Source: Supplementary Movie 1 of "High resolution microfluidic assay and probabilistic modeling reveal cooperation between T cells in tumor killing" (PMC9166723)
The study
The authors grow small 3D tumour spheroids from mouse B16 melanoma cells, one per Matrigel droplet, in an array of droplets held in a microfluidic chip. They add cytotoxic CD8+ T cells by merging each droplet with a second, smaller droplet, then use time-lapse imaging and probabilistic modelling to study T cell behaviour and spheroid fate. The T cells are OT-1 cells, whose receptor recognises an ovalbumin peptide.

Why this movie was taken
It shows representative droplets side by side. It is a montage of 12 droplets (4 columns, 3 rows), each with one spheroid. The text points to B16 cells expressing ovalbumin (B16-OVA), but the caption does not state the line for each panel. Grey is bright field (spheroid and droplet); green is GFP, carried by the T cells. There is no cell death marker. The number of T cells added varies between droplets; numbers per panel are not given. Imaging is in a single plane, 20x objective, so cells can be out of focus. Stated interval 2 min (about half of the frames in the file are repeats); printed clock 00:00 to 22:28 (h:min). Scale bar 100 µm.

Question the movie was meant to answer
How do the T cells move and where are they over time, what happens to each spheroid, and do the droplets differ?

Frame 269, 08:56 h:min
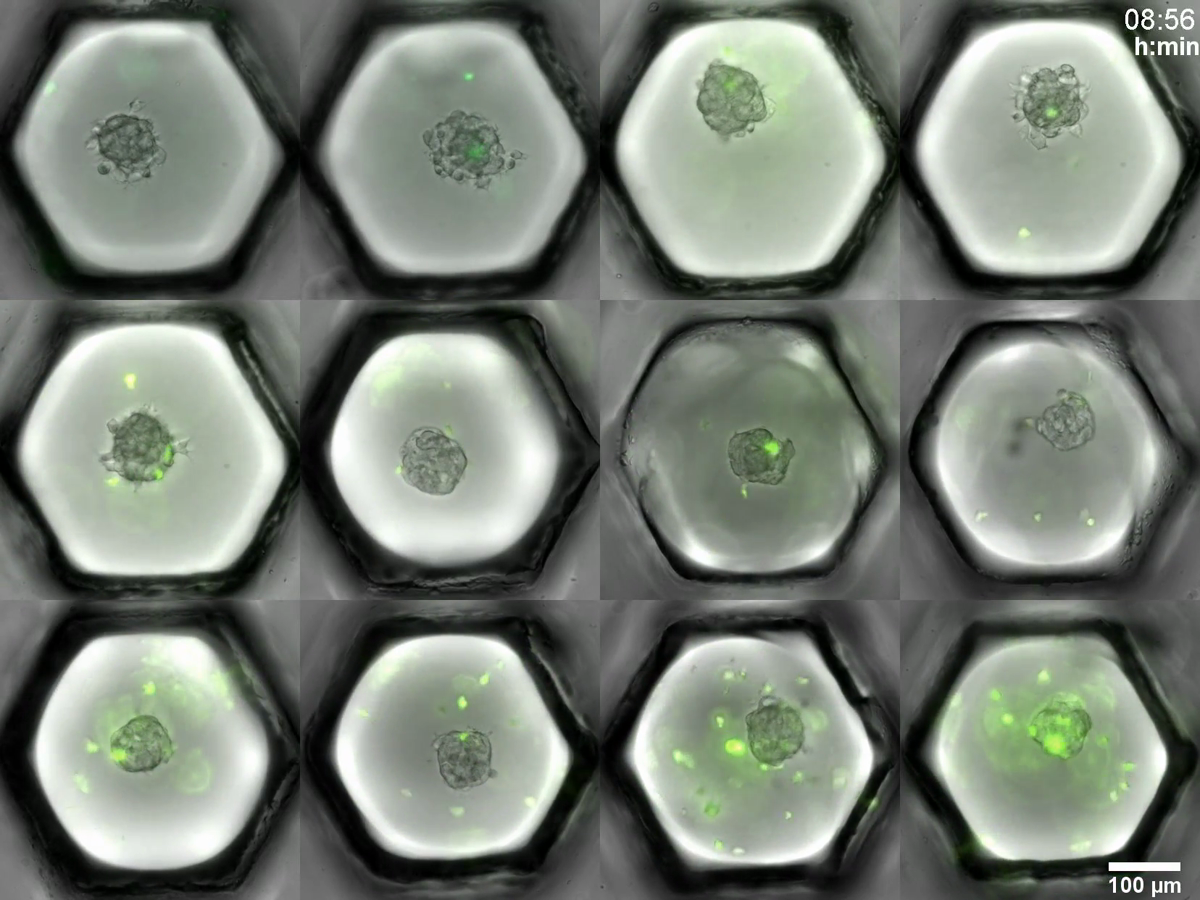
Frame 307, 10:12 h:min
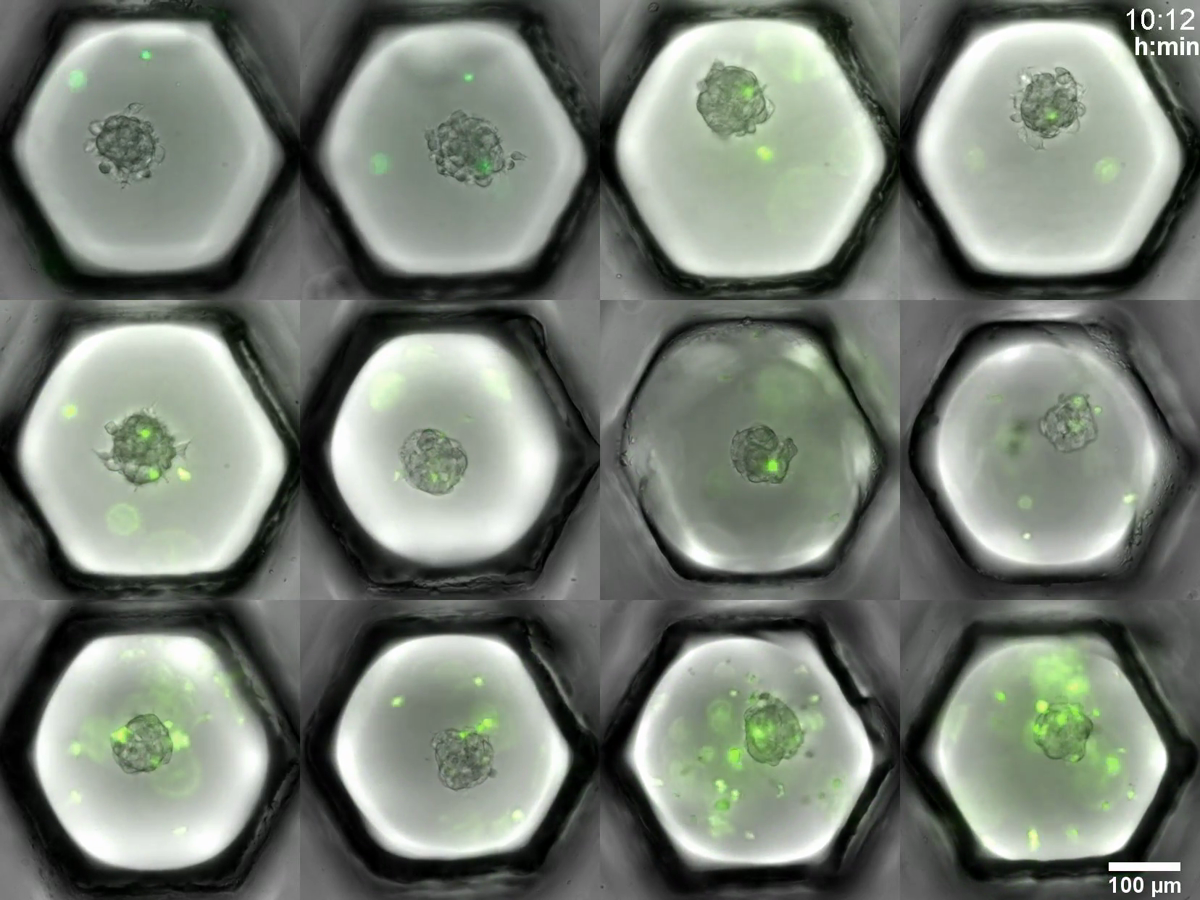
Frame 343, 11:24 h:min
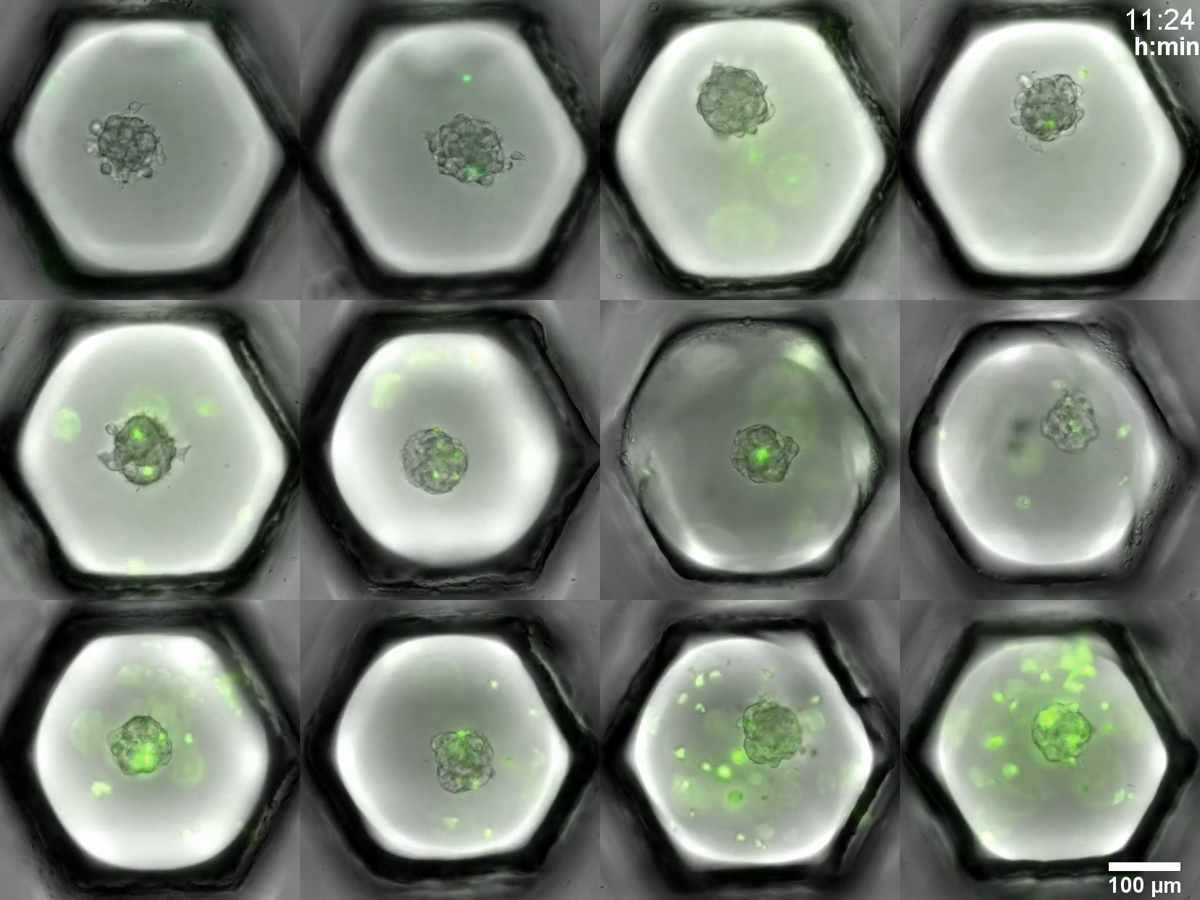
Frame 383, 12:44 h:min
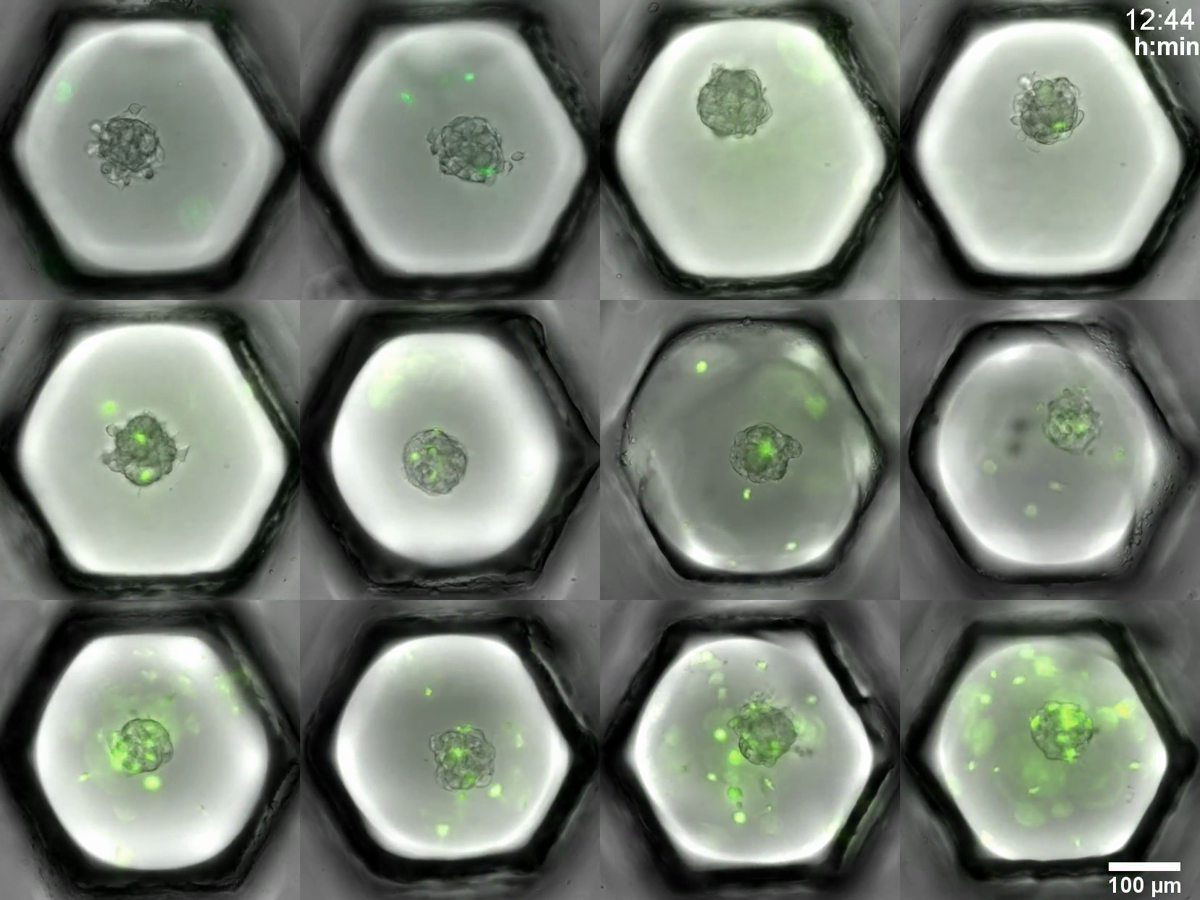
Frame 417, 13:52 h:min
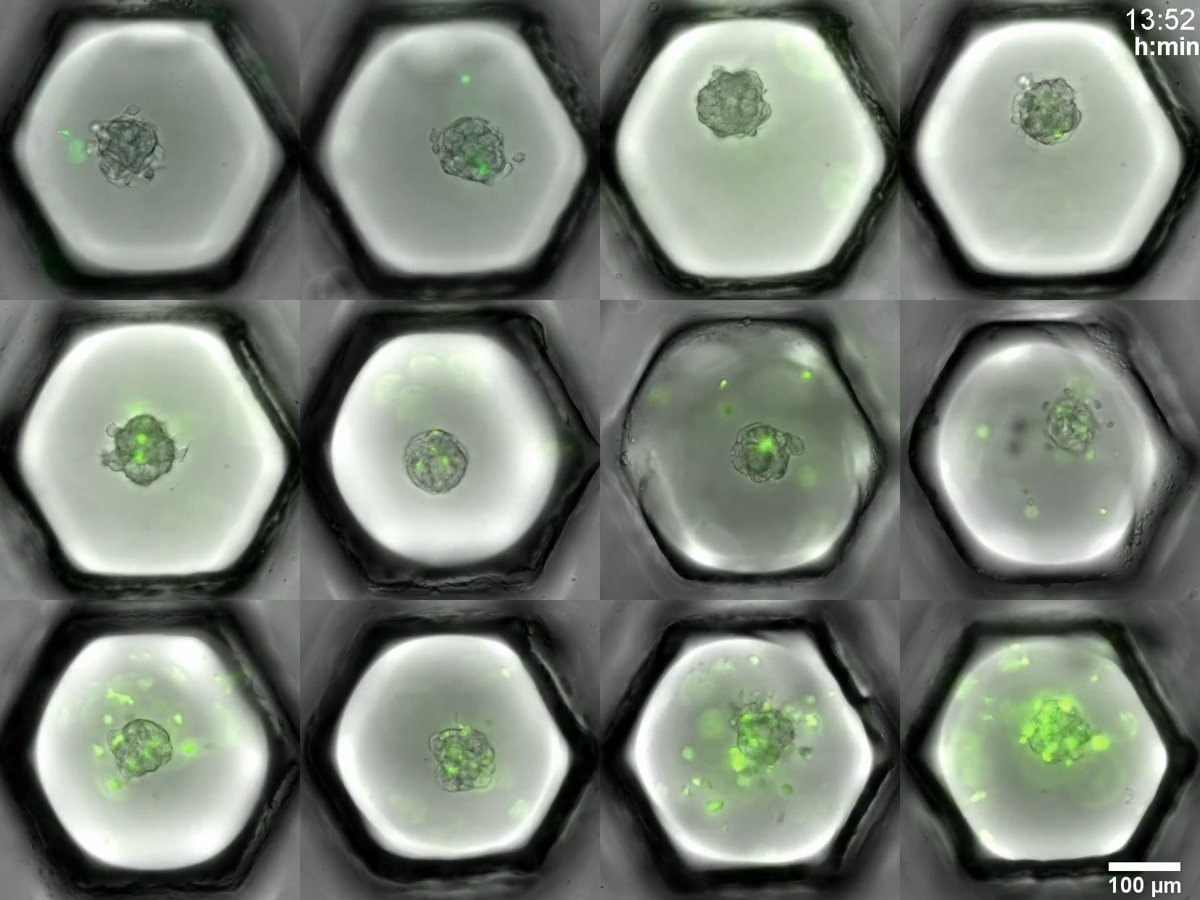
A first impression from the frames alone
One long-staying GFP signal precedes a near-simultaneous arrival of several T cells. Seen: no persistent GFP lies on this tumour until about 07:28-07:44. One GFP signal then stays with it for roughly seven hours while other T cells touch and leave. At 14:24-14:44 several sharp T cells appear close around the tumour, and by 15:16 several GFP spots lie on it. Independent random arrivals would more likely be spread out in time. Inference: the first T cell may change the niche (chemokine, IFN-gamma-raised MHC-I or ICAM-1), so later arrivals come faster and stay longer. Chance, division of the resident cell, or cells entering the focal plane could give the same picture. Established elsewhere: T cells that meet antigen can recruit others by CCL3/CCL4.

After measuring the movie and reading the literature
One T cell stays; several more arrive later
In 1 of 12 droplets a single T cell stayed on the tumour for about seven and a half hours before two, perhaps three, more arrived within about twenty minutes; T cells in view had become common three hours earlier, and faster arrival after first contact is already the paper's own main result.

What cannot be tested comes first: with one focal plane, no division marker and no blockade, this file cannot show why the cells came. 

The sighting is real, in 1 of 12 droplets. In the third droplet of the middle row a T cell settles on the tumour at about 07:12-07:28 and is followed as one wandering trace until about 14:36. One cell then lands on the right bud at 14:40-14:44, another touches the top at 14:52 and moves on, and a blurred third reaches the lower edge, its stay uncertain. Tumour-associated spots rise from about one to about three. One correction: of the other sharp cells nearby, one touches and leaves and one never arrives.

Did the resident call them? T cells in focus in the gel rose about ninefold at 11.6 h, three hours before the burst, and had also risen before the first cell settled. A chance triple within 20 minutes has a probability of about 0.1-5% under assumed event numbers, before allowing for picking this droplet from twelve. In 4 of 4 sparse droplets the wait for a doubled signal was no shorter than the wait for the first cell, though in panels 8, 10 and 11 it was shorter. Inward movement was inconsistent.

I added the missing rate test. Pooled over 11 droplets, entries per in-focus free-cell hour were 0.13 before the first retention (6 entries) and 0.26 after (129 entries). That leans towards feedback, but the split is biased, and only 4 of 11 droplets have entries on both sides: three rise and one falls. In this droplet the rate was 0 of 2.1 hours before, too little to judge, and 0.28 before against 0.20 during the burst, where the tracker missed arrivals. In Movie 3 the rate rose on the one OVA tumour and not on the one wild-type tumour, so antigen-dependent accumulation is supported there; its cause is not shown.

The idea is the source paper's headline. Fig. 3h shows attachment rising about 1.5-fold with one cell on the tumour and about threefold with four, while detachment is flat: the 'arrive faster' half of the lead holds at population level and the 'stay longer' half does not. Fig. 3d shows stepwise jumps and Fig. 4a a one-then-several series. The paper cites CCR5 swarming, tested with CCL3, CCL4 and CCR5 in eLife 2020.

Verdict: a true observation, an undecidable single example, and a conclusion already printed. What remains is one long delay before one burst, which few free cells can explain.

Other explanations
1) CCL3/4-CCR5 recruitment by the resident: fits eLife 2020 and Fig. 3h; molecule untested here; included in the 40%. 2) Longer stay (IFN-gamma, MHC-I, ICAM-1): against it, flat detachment rate in Fig. 3h and cell A leaving; about 5%. 3) Division of the resident: not the source of B and C, which are followed in from the gel; may add later spots; about 5% for the burst. 4) Focus change of the tumour: outline stays sharp while B and C move in laterally, rejected for them; possible for D and likely for the gel pool. 5) Splice, bleaching, gain jump: trace continuous, rejected. 6) Factors from dying tumour cells: untested; shedding becomes visible only later (about frames 501-573).

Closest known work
PMC9166723 (opened): same movie and same claim over 84 OVA and 81 WT droplets; differs in that stay time does not lengthen with CTL number. PMC7669268, Cytotoxic T cells swarm by homotypic chemokine signalling, eLife 2020 (opened at passages): CTLs on cognate tumouroids recruit distant CTLs through CCL3/CCL4 and CCR5 with positive feedback, in larger many-cell assays. Left as new: only the anecdote of a 7.5 h delay before a burst in one droplet.

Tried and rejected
Two-step retention times: unreliable where unit area is wrong (panel 9 38 px, panel 12 already a cluster); doubled area is only a proxy for a second cell; panels 8, 10 and 11 gave shorter gaps (2.2, 3.5, 1.9 h vs first waits of 12.5, 7.8, 2.5 h), which is against my long-gap reading though 10 and 11 hold many cells. Panel 1: no retention. Inward-step test: inconsistent and without positive control. Entry-rate test: separates OVA from WT in Movie 3 but misses part of the panel 7 burst and counts edge recrossings; not conclusive. Duplicate-frame detection: no clean threshold, not used.

